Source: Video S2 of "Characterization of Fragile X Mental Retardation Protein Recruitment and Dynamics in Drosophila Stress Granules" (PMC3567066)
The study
DFMRP is an RNA-binding protein. The authors use cultured Drosophila Schneider cells, and fly ovaries, to study how dFMRP relates to stress granules, cytoplasmic bodies that cells can form under stress such as arsenite or heat shock. They delete one conserved domain of dFMRP at a time and compare how each version behaves.

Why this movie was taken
It is one of a set of live recordings of GFP-tagged full-length or deleted dFMRP during arsenite treatment. Here the cells were transfected 48 h earlier with GFP-ΔPP, dFMRP lacking its N-terminal protein-protein interaction domain (residues 116-212). Green is the GFP-ΔPP protein itself; there is no other marker. Single panel, confocal microscopy (488 nm laser). Arsenite (0.5 mM) was added and recording began immediately. Images were taken every 3 min for about 1.5 h (30 frames); the clock printed at top right runs from 0 to 5222 s. No scale bar is visible in the first and last frames.

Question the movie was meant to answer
Does the distribution of GFP-ΔPP within the cells change during arsenite treatment, and if so, when and how?

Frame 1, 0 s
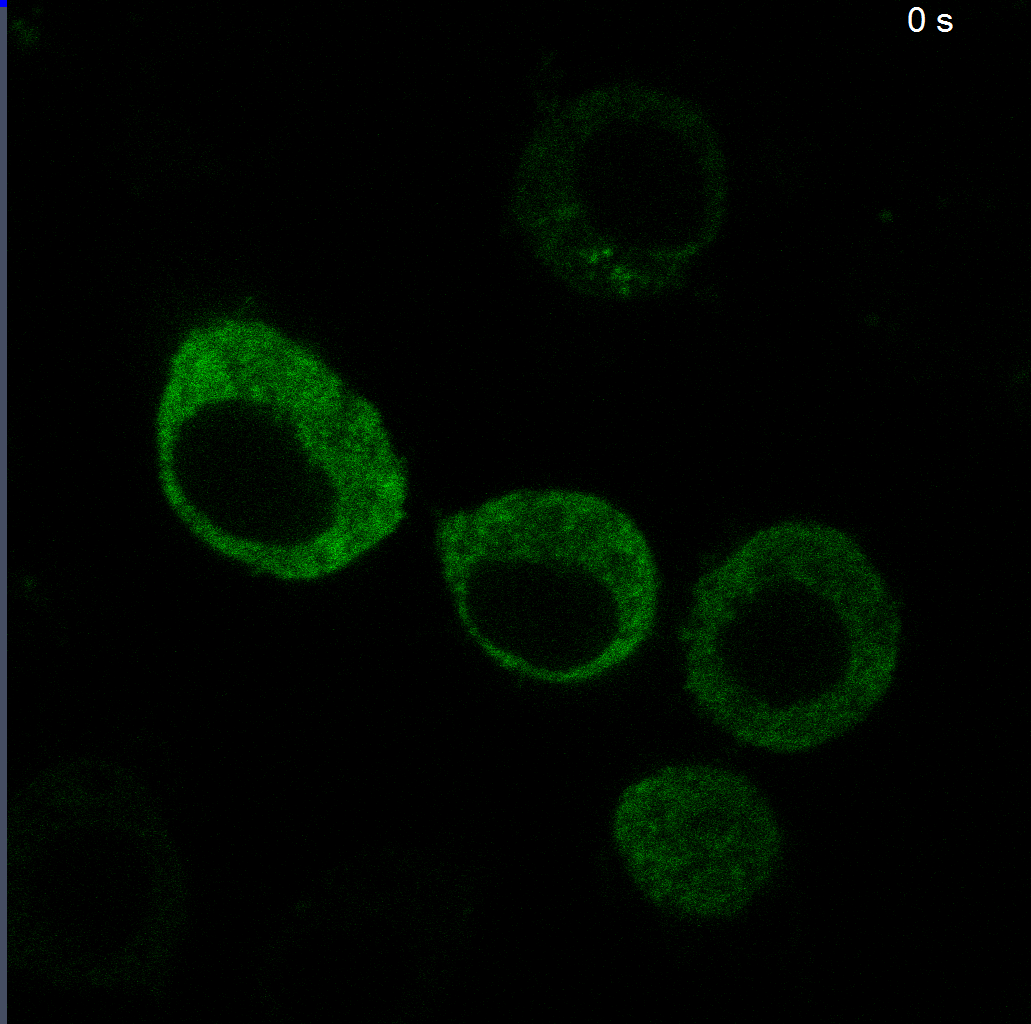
These are Schneider cells, a Drosophila line, carrying dFMRP that lacks its N-terminal protein-protein interaction domain but should keep its RNA-binding regions. From other work, FMRP proteins travel with mRNAs in ribonucleoprotein complexes, often on ribosomes, and tune their translation. Arsenite causes oxidative and protein-folding stress; initiation is blocked, largely through eIF2α phosphorylation, ribosomes run off, and the released mRNAs can condense with RNA-binding proteins into stress granules. The experiment asks whether dFMRP can still be drawn into such bodies without this set of protein contacts.

At 0 s, with arsenite only just added, the cells are essentially in their starting state. GFP-ΔPP fills the cytoplasm and is largely excluded from the nucleus, the big dark oval in most cells, so the truncated protein is still retained in the cytoplasm at steady state. Its fine mottling probably reflects organelles that exclude it. One small cell shows no nucleus, probably because the optical section misses it. Expression varies widely, as expected after transient transfection. Most cells have no distinct granules, but one weakly expressing cell already holds a few small juxtanuclear puncta. They are too early to credit to arsenite and could be pre-existing RNP bodies, aggregates or autofluorescent vesicles; GFP alone cannot tell.

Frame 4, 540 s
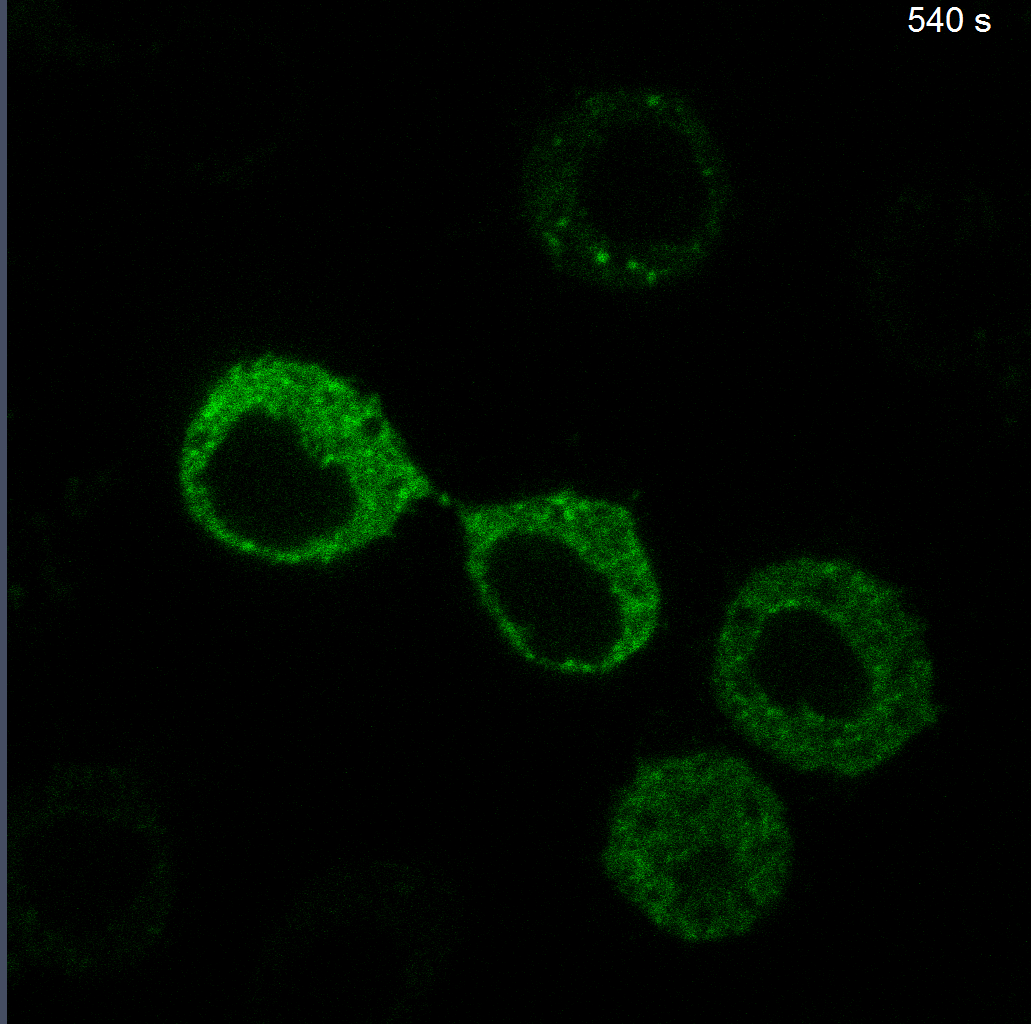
GFP-ΔPP is starting to lose its even spread through the cytoplasm within nine minutes of arsenite. The change is gradual: the protein is still nearly smooth at 180 s, but by 540 s the cytoplasm is coarser and tiny bright grains dot the two cells of middling expression, some beside the nucleus. This would fit early condensation of RNPs as initiation falls and mRNAs leave polysomes, but most of the protein remains diffuse and the grains are barely above the mottling. In the weakly expressing cell, the initial juxtanuclear puncta become rounder and brighter, and others now appear all around the nucleus. Its response may be starting too, but the early puncta still argue against arsenite as the sole cause.

The cells are also changing shape. The brightest cell's nucleus becomes indented, and a thin beaded strand appears between it and its neighbour, perhaps a membrane tether or a leftover division bridge. The small cell's section widens and its centre darkens slightly, so focal drift contributes to some changes.

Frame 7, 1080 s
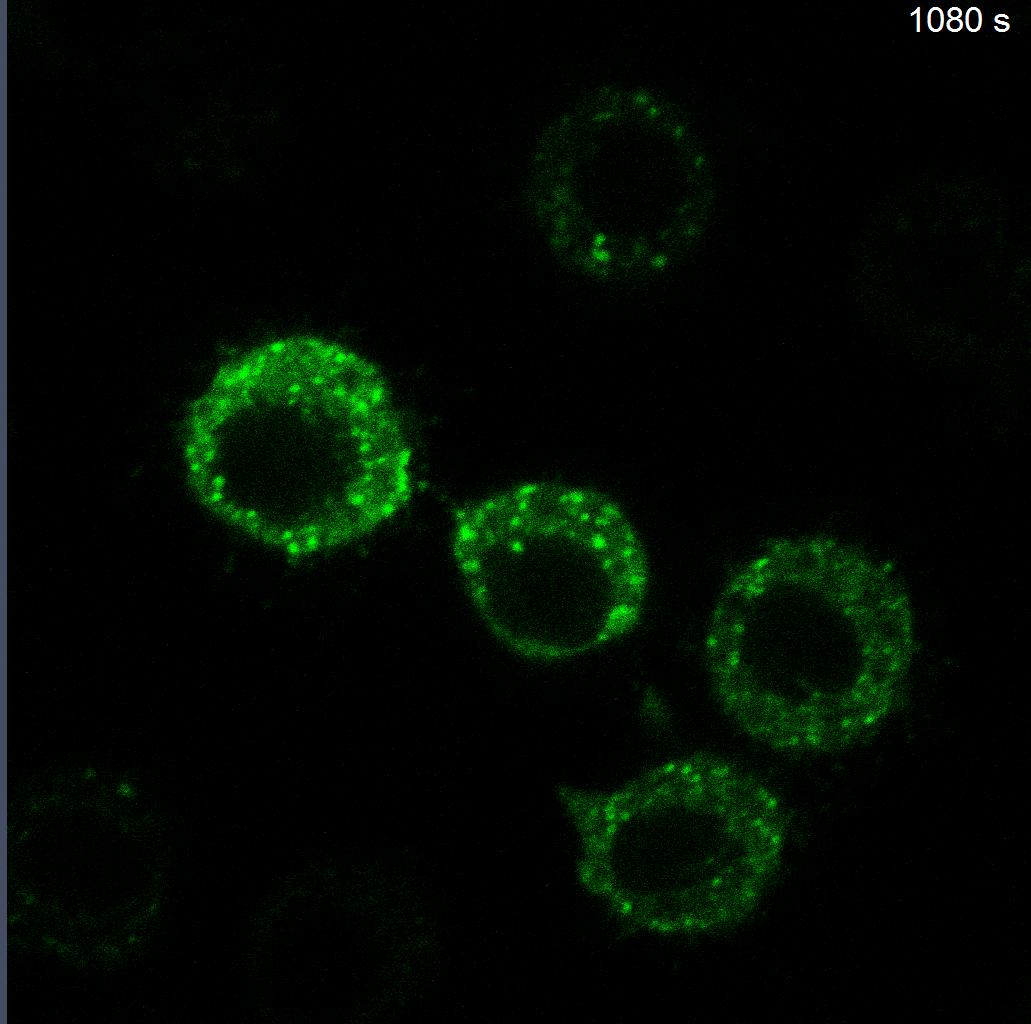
GFP-ΔPP is now condensing into distinct cytoplasmic granules, so losing the N-terminal interaction domain does not prevent its assembly into bodies. Fine grains multiply by 720 s, most clearly in the brightest cell's neighbour, and by 900-1080 s all four well-expressing cells hold larger, rounder granules, which carry roughly a tenth to a fifth of their signal. Even a very faint cell gains puncta, which argues against high expression alone driving this; an even fainter one beside it stays almost smooth, perhaps only because its puncta are too dim to see. The timing fits stress granules forming as mRNAs leave polysomes, with GFP-ΔPP probably recruited through its RNA-binding regions or remaining partners, but no second marker confirms their identity. Growth could come from fusion or continued recruitment; three-minute sampling cannot separate these. A substantial diffuse pool remains, and the nuclei stay largely free of signal.

The weakly expressing cell gains more puncta around its nucleus, while a few on one side draw into a tight, bright group, so it seems to join the response. The brightest cell rounds up, with faint fringes resembling retraction fibres, while the strand to its neighbour thins. The small cell now shows a clear nucleus, so its section has probably shifted, but granules appearing in every well-expressing cell cannot be explained by focus alone.

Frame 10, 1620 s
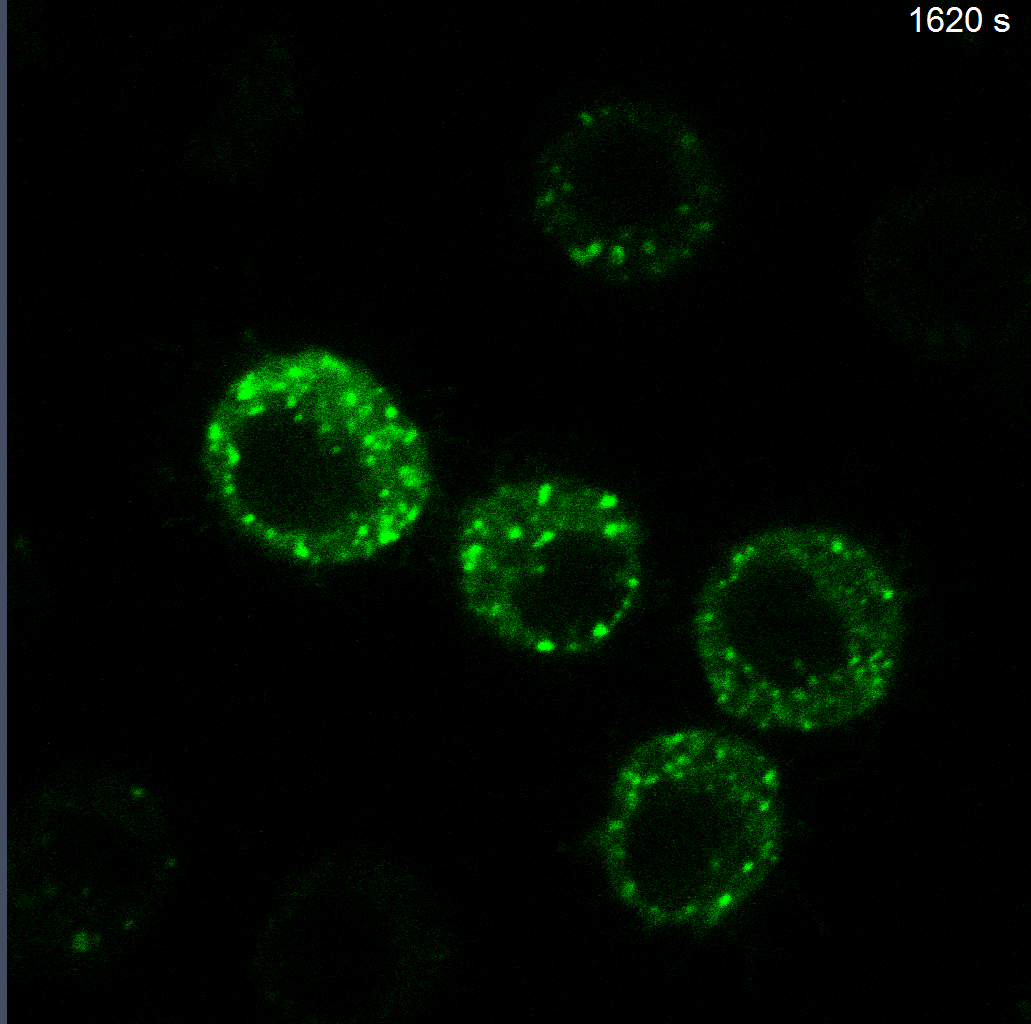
GFP-ΔPP granules are now growing: by 1620 s they hold about a fifth to a quarter of each well-expressing cell's signal, about one and a half to two times the share at 1080 s. Total signal in the cells changes much less, so the protein is mainly moving from the diffuse pool into granules. The brightest cell keeps about as many granules, but bigger ones, which points to continued recruitment. In its neighbour many dots are still present at 1440 s, and only at 1620 s do they appear as fewer, larger granules. Several of these are elongated or paired, as expected if granules meet and merge, but its nucleus is also cut differently in that frame, so granules may simply have moved out of plane. In other stress-granule systems, small foci likewise coalesce into larger bodies, helped by microtubules (PMC3132543).

The pace varies. The rightmost well-expressing cell still holds mostly fine grains, while the weakly expressing cell has coarse clusters, so granule size does not simply follow expression. Diffuse protein persists everywhere, and nuclei stay largely clear.

The cells keep rounding: the strand between the brightest cell and its neighbour is lost from view, and the lowest well-expressing cell largely withdraws its pointed extension, probably reflecting cytoskeletal or adhesion changes.

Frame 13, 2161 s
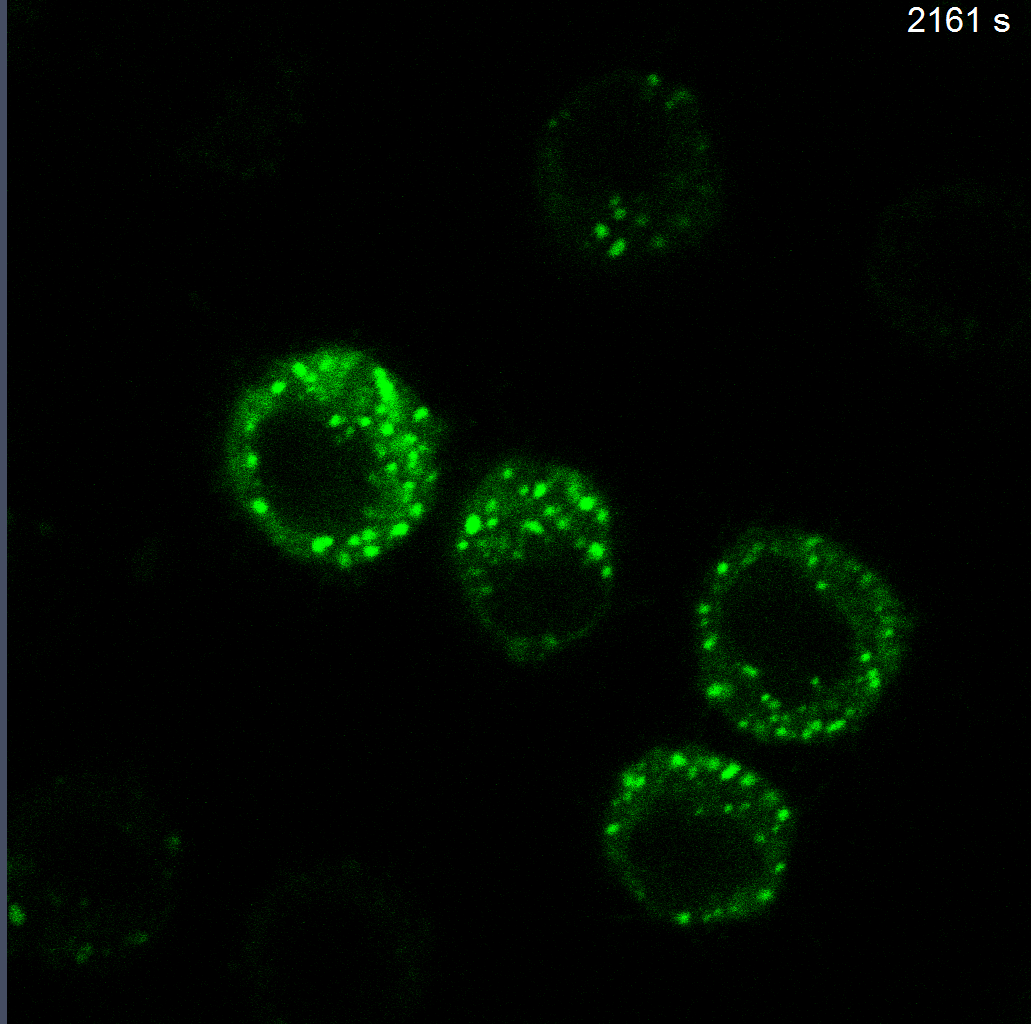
The slower cells are catching up: GFP-ΔPP in the rightmost well-expressing cell, still mostly fine grains at 1620 s, has gathered into distinct, rounder granules by 1981-2161 s, and the lowest well-expressing cell's granules are coarser too. The response therefore seems shared but asynchronous, perhaps because cells differ in arsenite uptake or in how fast translation shuts down. Granule positions change between frames, which would allow encounters and fusion, but individual bodies cannot be followed reliably at this interval.

The brightest cell's neighbour now shows more granules again, crowded into its thicker cytoplasm while the thin rim around the nucleus has few. Its earlier apparent drop in number was thus probably partly a change of section, not pure coarsening. Diffuse GFP-ΔPP remains, consistent with a pool outside the granules that may exchange with them, and nuclei stay largely clear.

The strand between the brightest cell and its neighbour briefly reappears at 1800 s, so its earlier disappearance did not prove it had broken.

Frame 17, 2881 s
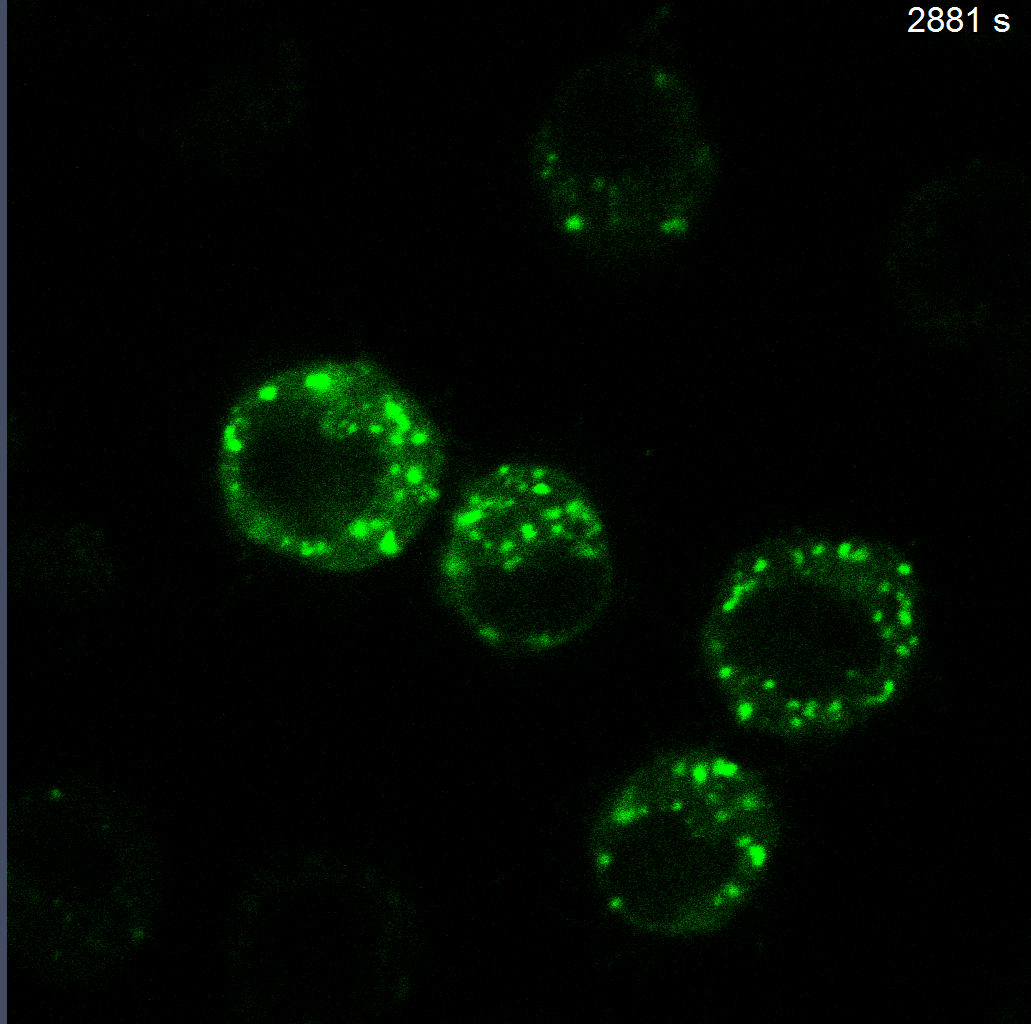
The response has moved from making new granules to slowly remodelling existing ones. The brightest cell shows this best: its many medium-sized bodies give way to fewer, larger ones, including a big irregular mass at the cell edge that builds up by 2521-2701 s and is still there, more compact, at 2881 s. The lowest well-expressing cell follows the same trend: a cluster of touching granules on one side at 2701 s appears as one large body with a small satellite by 2881 s. The rightmost keeps many separate granules, though they go on growing, and the brightest cell's neighbour changes little overall.

The weakly expressing cell gives the best hint of fusion so far. Its loose cluster is reduced to two touching puncta at 2341 s, one elongated body at 2521 s and a rounder one at 2701 s. Liquid-like droplets would merge and relax this way, but some puncta may simply have left the optical section.

GFP-ΔPP still has a diffuse pool, and no cell is clearly dissolving its granules, so the condensed state is being maintained without the N-terminal interaction domain.

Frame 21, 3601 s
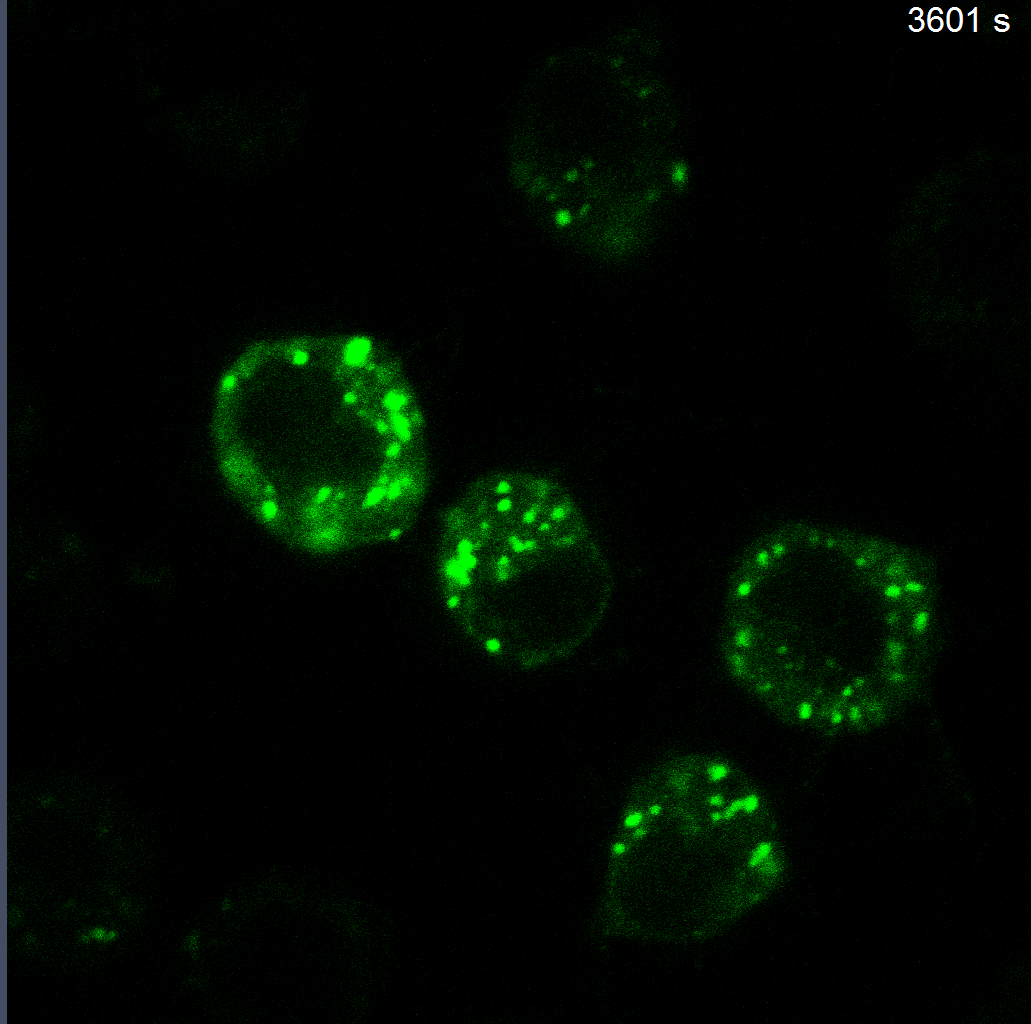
GFP-ΔPP granules keep changing shape after an hour of arsenite, but the overall response has nearly levelled off: they still hold roughly 30-40% of the signal in each well-expressing cell, little different from 2881 s, with no sign of general disassembly. In the brightest cell, the large body at the cell edge appears as two touching parts at 3061 s, looks compact by 3241 s and persists to 3601 s, as expected for merging granules. In its neighbour, granules on the facing side gather into a lumpy mass by 3601 s. That mass has not rounded up, so its granules may be adhering or relaxing slowly rather than fusing like fluid drops; overlap within the optical section could look similar. The rightmost cell keeps separate granules, some dimmer now, but focus could explain that. In the weakly expressing cell, a haze builds on the side facing the other cells, perhaps granules lying just outside the section.

The cells are not simply rounding up, as earlier notes suggested: short-lived corners form on the brightest cell, and the lowest well-expressing cell regains a blunt point. Their cortex probably remains active, and its movements may reposition granules. The diffuse cytoplasmic pool persists.

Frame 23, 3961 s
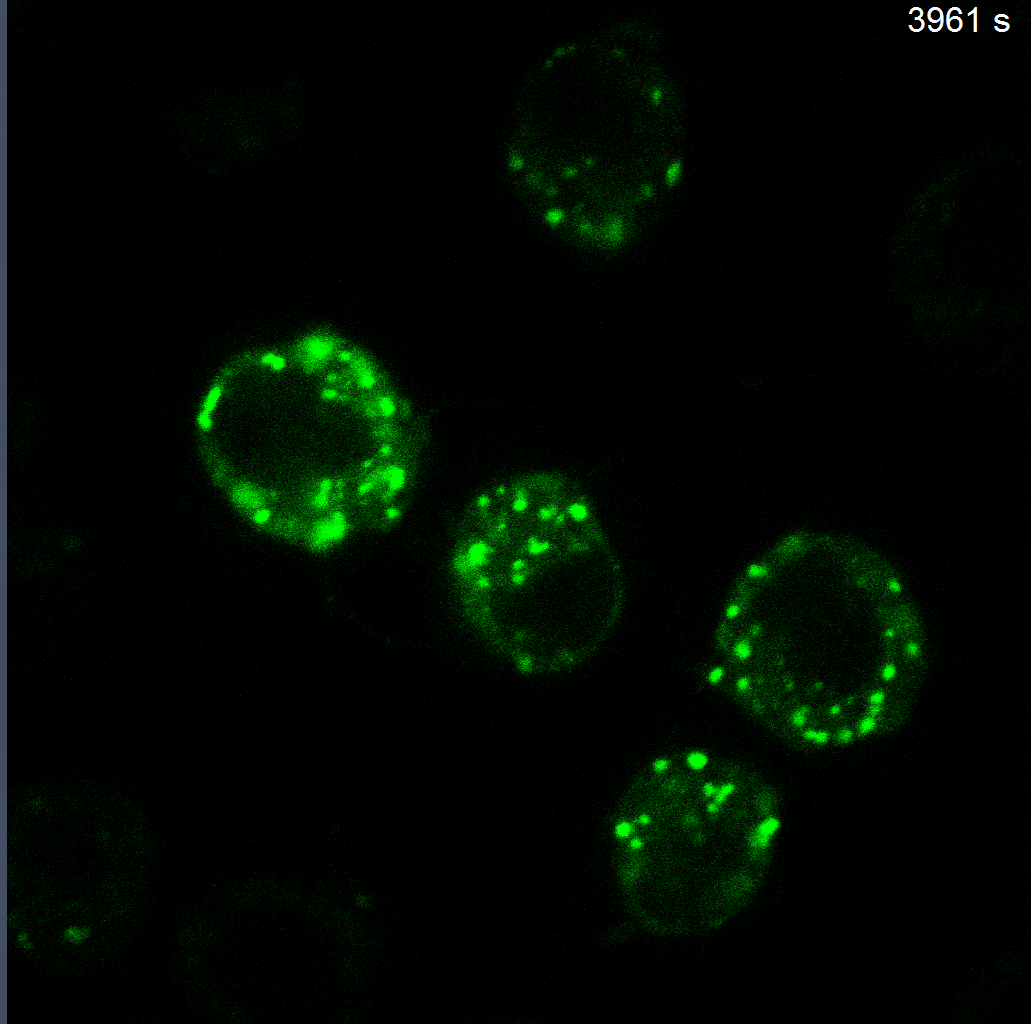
The granules are still being rearranged, with no sign of net disassembly, and some of the apparent change now comes from bodies crossing the optical section. In the brightest cell, the thin cytoplasm beside the nucleus holds a row of separate puncta at 3781 s and one rod-like body by 3961 s. They may be merging or packing end to end in the narrow space between nucleus and cortex. In its neighbour, the lumpy mass looks more compact, but its outer lobes are replaced by haze, so they may have left focus rather than relaxed into it. The brightest cell's large edge body also blurs, which need not mean dissolution. In the weakly expressing cell, a group of granules appears at 3781 s where there was only haze and blurs again at 3961 s, so it has probably moved through the plane rather than newly condensed.

The rightmost cell's granules are bright again, so their earlier dimming was probably focal. Its angular side smooths, while one granule now sits in a small bulge on the opposite side, suggesting that cortical movements can carry granules along. The lowest well-expressing cell again loses its blunt point. Diffuse GFP-ΔPP persists, and nuclei remain largely clear.

